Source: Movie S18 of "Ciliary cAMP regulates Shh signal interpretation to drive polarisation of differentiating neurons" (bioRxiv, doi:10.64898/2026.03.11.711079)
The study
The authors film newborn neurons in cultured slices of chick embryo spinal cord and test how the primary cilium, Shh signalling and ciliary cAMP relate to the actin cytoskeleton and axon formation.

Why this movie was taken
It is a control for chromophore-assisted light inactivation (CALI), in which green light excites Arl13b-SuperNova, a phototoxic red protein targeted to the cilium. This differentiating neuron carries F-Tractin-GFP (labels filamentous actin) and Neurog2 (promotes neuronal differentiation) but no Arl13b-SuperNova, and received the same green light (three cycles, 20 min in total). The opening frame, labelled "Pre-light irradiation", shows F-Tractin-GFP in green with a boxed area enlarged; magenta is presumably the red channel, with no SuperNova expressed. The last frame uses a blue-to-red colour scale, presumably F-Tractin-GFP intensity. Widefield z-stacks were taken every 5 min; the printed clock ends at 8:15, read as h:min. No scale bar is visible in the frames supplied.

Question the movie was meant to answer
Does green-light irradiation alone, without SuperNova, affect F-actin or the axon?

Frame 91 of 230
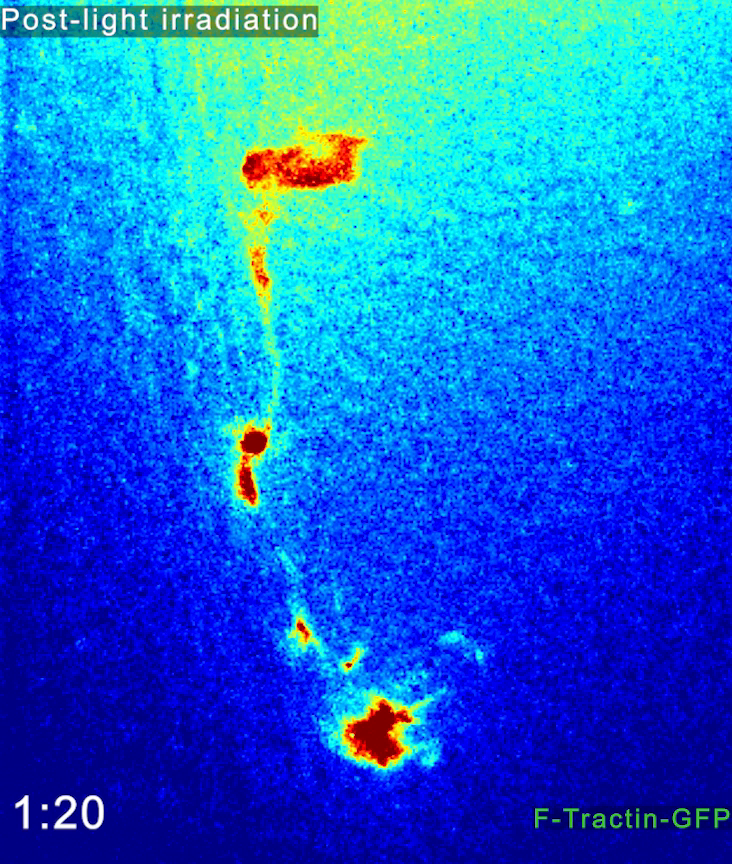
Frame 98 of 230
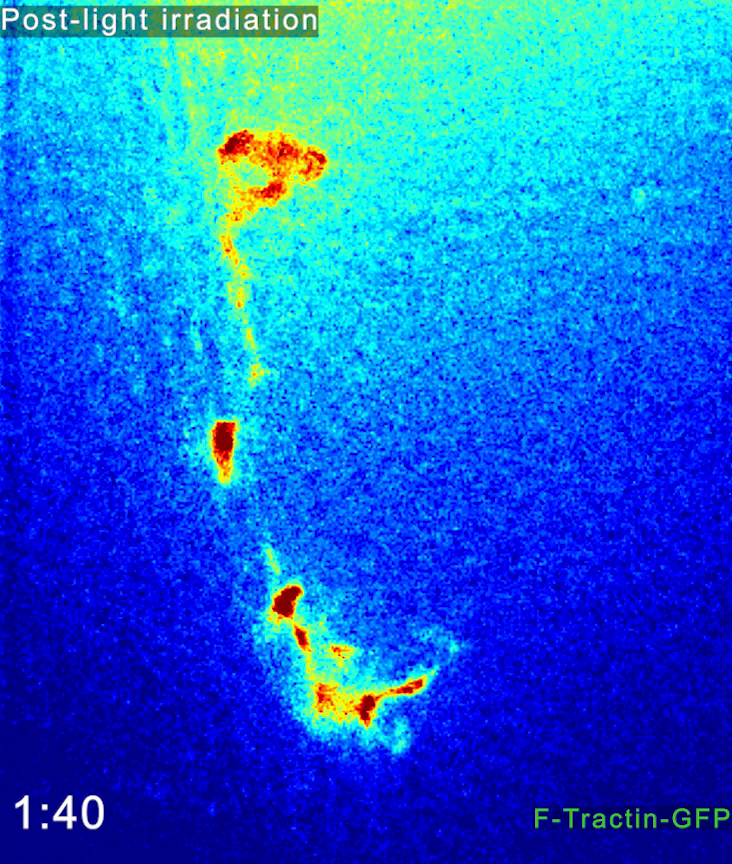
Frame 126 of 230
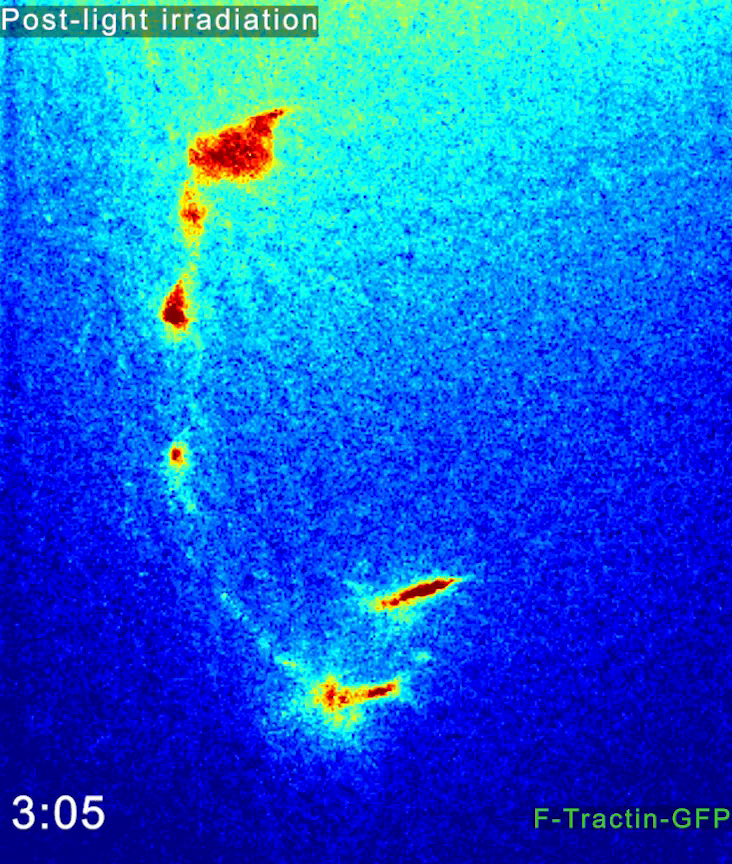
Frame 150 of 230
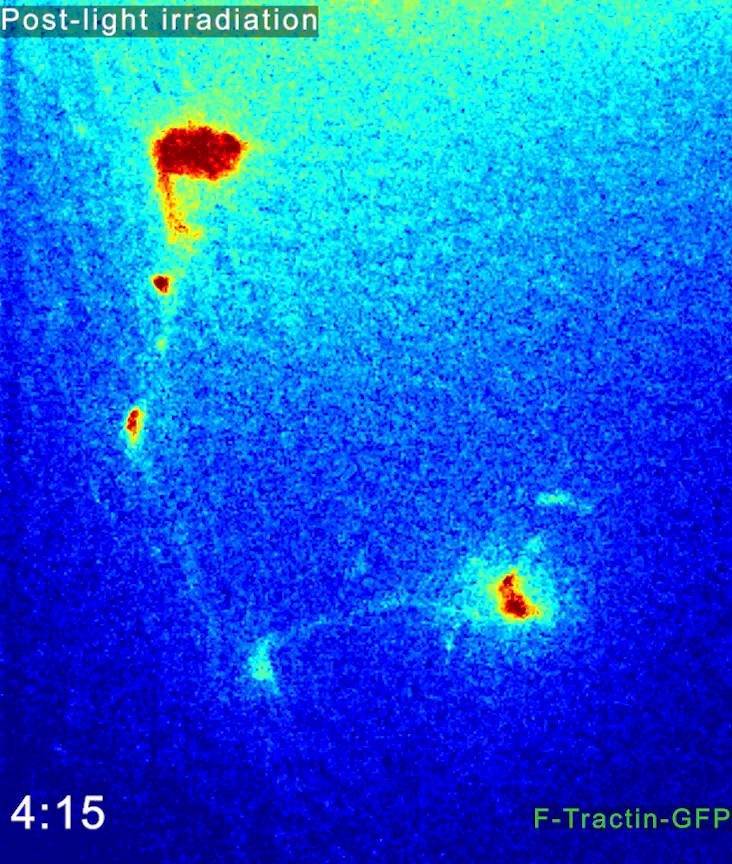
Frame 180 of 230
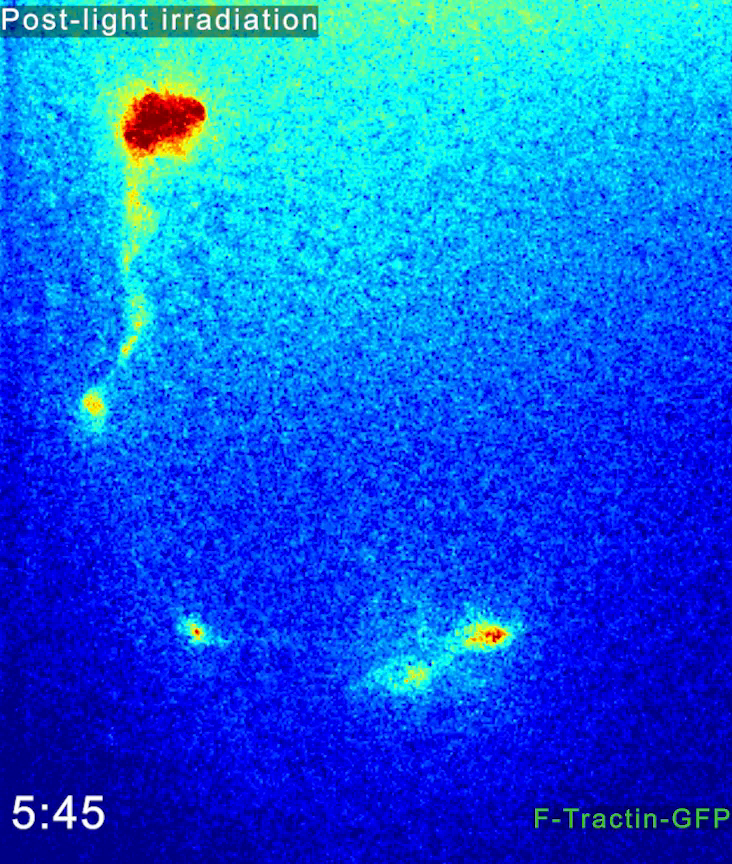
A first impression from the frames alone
The axon turns by splitting its growth cone, then removing the original tip. Seen: a lobe emerges from the side of the growth cone at about 2:15-2:20. Two separate actin-rich masses coexist at 2:40-3:05, a clear fork links both at 3:20, and by 4:15 the old tip is only a weak stub at the bend while the new arm advances. Established: growth cones can branch by bifurcation, and branches compete. Inference: here a large change of heading comes from choosing between two arms rather than from bending one growth cone. Both arms hold strong actin at 3:05, so actin content at that moment does not obviously predict which survives.

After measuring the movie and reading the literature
A growing axon forks, then drops one arm
In one control movie the tip of a chick spinal cord axon divides in two and the original arm fades away while the sideways arm advances, a sequence seen clearly in 1 of 6 neurons examined and close to behaviour already filmed in chick commissural axons.

What is not tested comes first. This movie carries only an F-actin label, so it cannot show whether the old arm's membrane was withdrawn, whether the arms competed, or why one survived. The full sequence was seen once: 1 of 6 neurons examined, 0 of 5 in the other movies opened.

The event itself is real. At 2:15 the growth cone is one mass; at 2:20 a second has left its upper right side. At 3:20-3:35 each arm is joined by its own link to one shaft, about 70 degrees apart. The new arm then moves right against the leftward drift of the cell body.

The old arm goes between 3:40 and 4:15. Its tip stays where it was, or a little further out, while the link thins; then a stub remains. In averages aligned on the bend, signal 60-100 pixels along it falls from 17-29 to 7.0-7.5 by 4:15-4:30 and then to the control level, while the new arm at the same distance remains detectable. An arm emptied of F-actin would look the same.

Three results go against the first reading. At 3:05 the old arm is stronger, as stated, but the survivor is stronger at 2:45-3:00 and from 3:15 on at every threshold, so that one frame says little. The growth cone had probed to the right before it split, so a direction may have been kept rather than found. And the turn did not clearly last: from 6:40 to 7:30 the leading mass moves back about 200 pixels, its flux halves and it blurs, so retraction, focus and label loss are mixed. A thin process with a bright dot also appears below, of unknown identity.

Forked tips appear in 3 of 5 other movies with mixed outcomes: S20 (unirradiated, membrane marker) keeps both arms, S24 (unirradiated) loses the side arm and keeps its heading, S19 (the SuperNova cell) loses the left arm. S17 is only suggestive. Forking therefore does not need green light; whether tip replacement does is open.

The paper does not discuss splitting or turning; Figures 4C' and S4C' show another cell. The nearest known work, opened, is PMC8248161: in chick spinal cord 80% of dI1 growth cones split in the floor plate and lose one branch, and 16% split just before turning. What is left as new is one sideways survivor with an actin label. Low interest.

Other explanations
1) Old arm persists but loses F-actin or leaves focus: about 0.2. For: no membrane marker; tip stays in place while its shaft dims; a thin process with a dot appears below at 6:25-8:15. Against: signal at control level from 4:35 to 5:30 while the new shaft is detected; stub shortens into the shaft. An arm emptied of F-actin would pass the same test, so this is not excluded.
2) Second labelled axon: about 0.05-0.07. For: faint parallel fibres and an isolated spot at upper right. Against: lobe leaves the one mass at 2:15-2:20 and a fork joins it to the shaft.
3) Drift or display artefact: under 0.03. Drift is leftward, the new arm goes right; two masses survive three thresholds at most times, though blob segmentation merged them at 2:40, 2:45-2:50.
4) Green light contributes: about 0.1. For: the longer earlier tip had shortened by 0:20 after irradiation, and the full sequence is clear only in this irradiated cell. Against: forks in unirradiated S20 and S24.
5) A continuously bending growth cone with a large filopodium: about 0.1. Against: separate shafts to each arm at 3:20-3:35 and 3:40-3:55.
The rivals overlap and do not sum to one.

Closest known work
Nearest, PMC8248161 (opened at relevant passages), Dumoulin et al. 2021, live imaging of intact chick spinal cord: 80% of dI1 commissural growth cones (n=116 axons, 4 embryos) split transiently while crossing the floor plate into two roughly equal branches, one persisting and the other retracted; 16% (n=305 axons, 7 embryos) split transiently just before turning rostrally. Same: species, spinal cord, split then loss of one arm, splitting near a turn. Left as new: one instance where the sideways arm survives at about 70 deg to the old one (there the floor-plate survivor grows straight on), with an F-actin label showing the old arm's shaft thin before its tip goes; position relative to the floor plate is unknown here.
PMC2278142 (opened at passages): zebrafish nucMLF growth cones retract and redirect; in laminin mutants they split into divergent axons; wild-type axons rarely branch.
PMC3549987 (opening only): motor axons branch by growth cone bifurcation.
PMC3911915, PMC3240471 (openings only): growth of one branch with withdrawal of others.
From memory, not opened: grasshopper pioneer and Aplysia work on steering by keeping one growth cone branch and pruning the rest.

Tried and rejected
Repeated frames: removed before measuring. Soma drift: tracked, but threshold-based centroids were rough and some picks wrong (3:30). Blob segmentation merged the arms at some times, so fixed regions at three thresholds were used; these include halo. 'Actin does not foretell the survivor' rests on 3:05; the reverse claim is not made either, since the old arm also led at 2:20-2:30 and 3:05, and there is one event. Persistence of the old arm: tested with bend-aligned averages and a positive control; near the bend (20-40 px) the old direction and the control direction were similar at 4:00-4:10 because the stub blob spreads, so only 60-100 px is used. Permanence of the new heading: came out against. Microtubule, adhesion and membrane tests: cannot be run on this movie. Frequency in unirradiated cells: cannot be run with one cell per movie. No scale bar, so no microns. Searches did not return the classic steering papers.

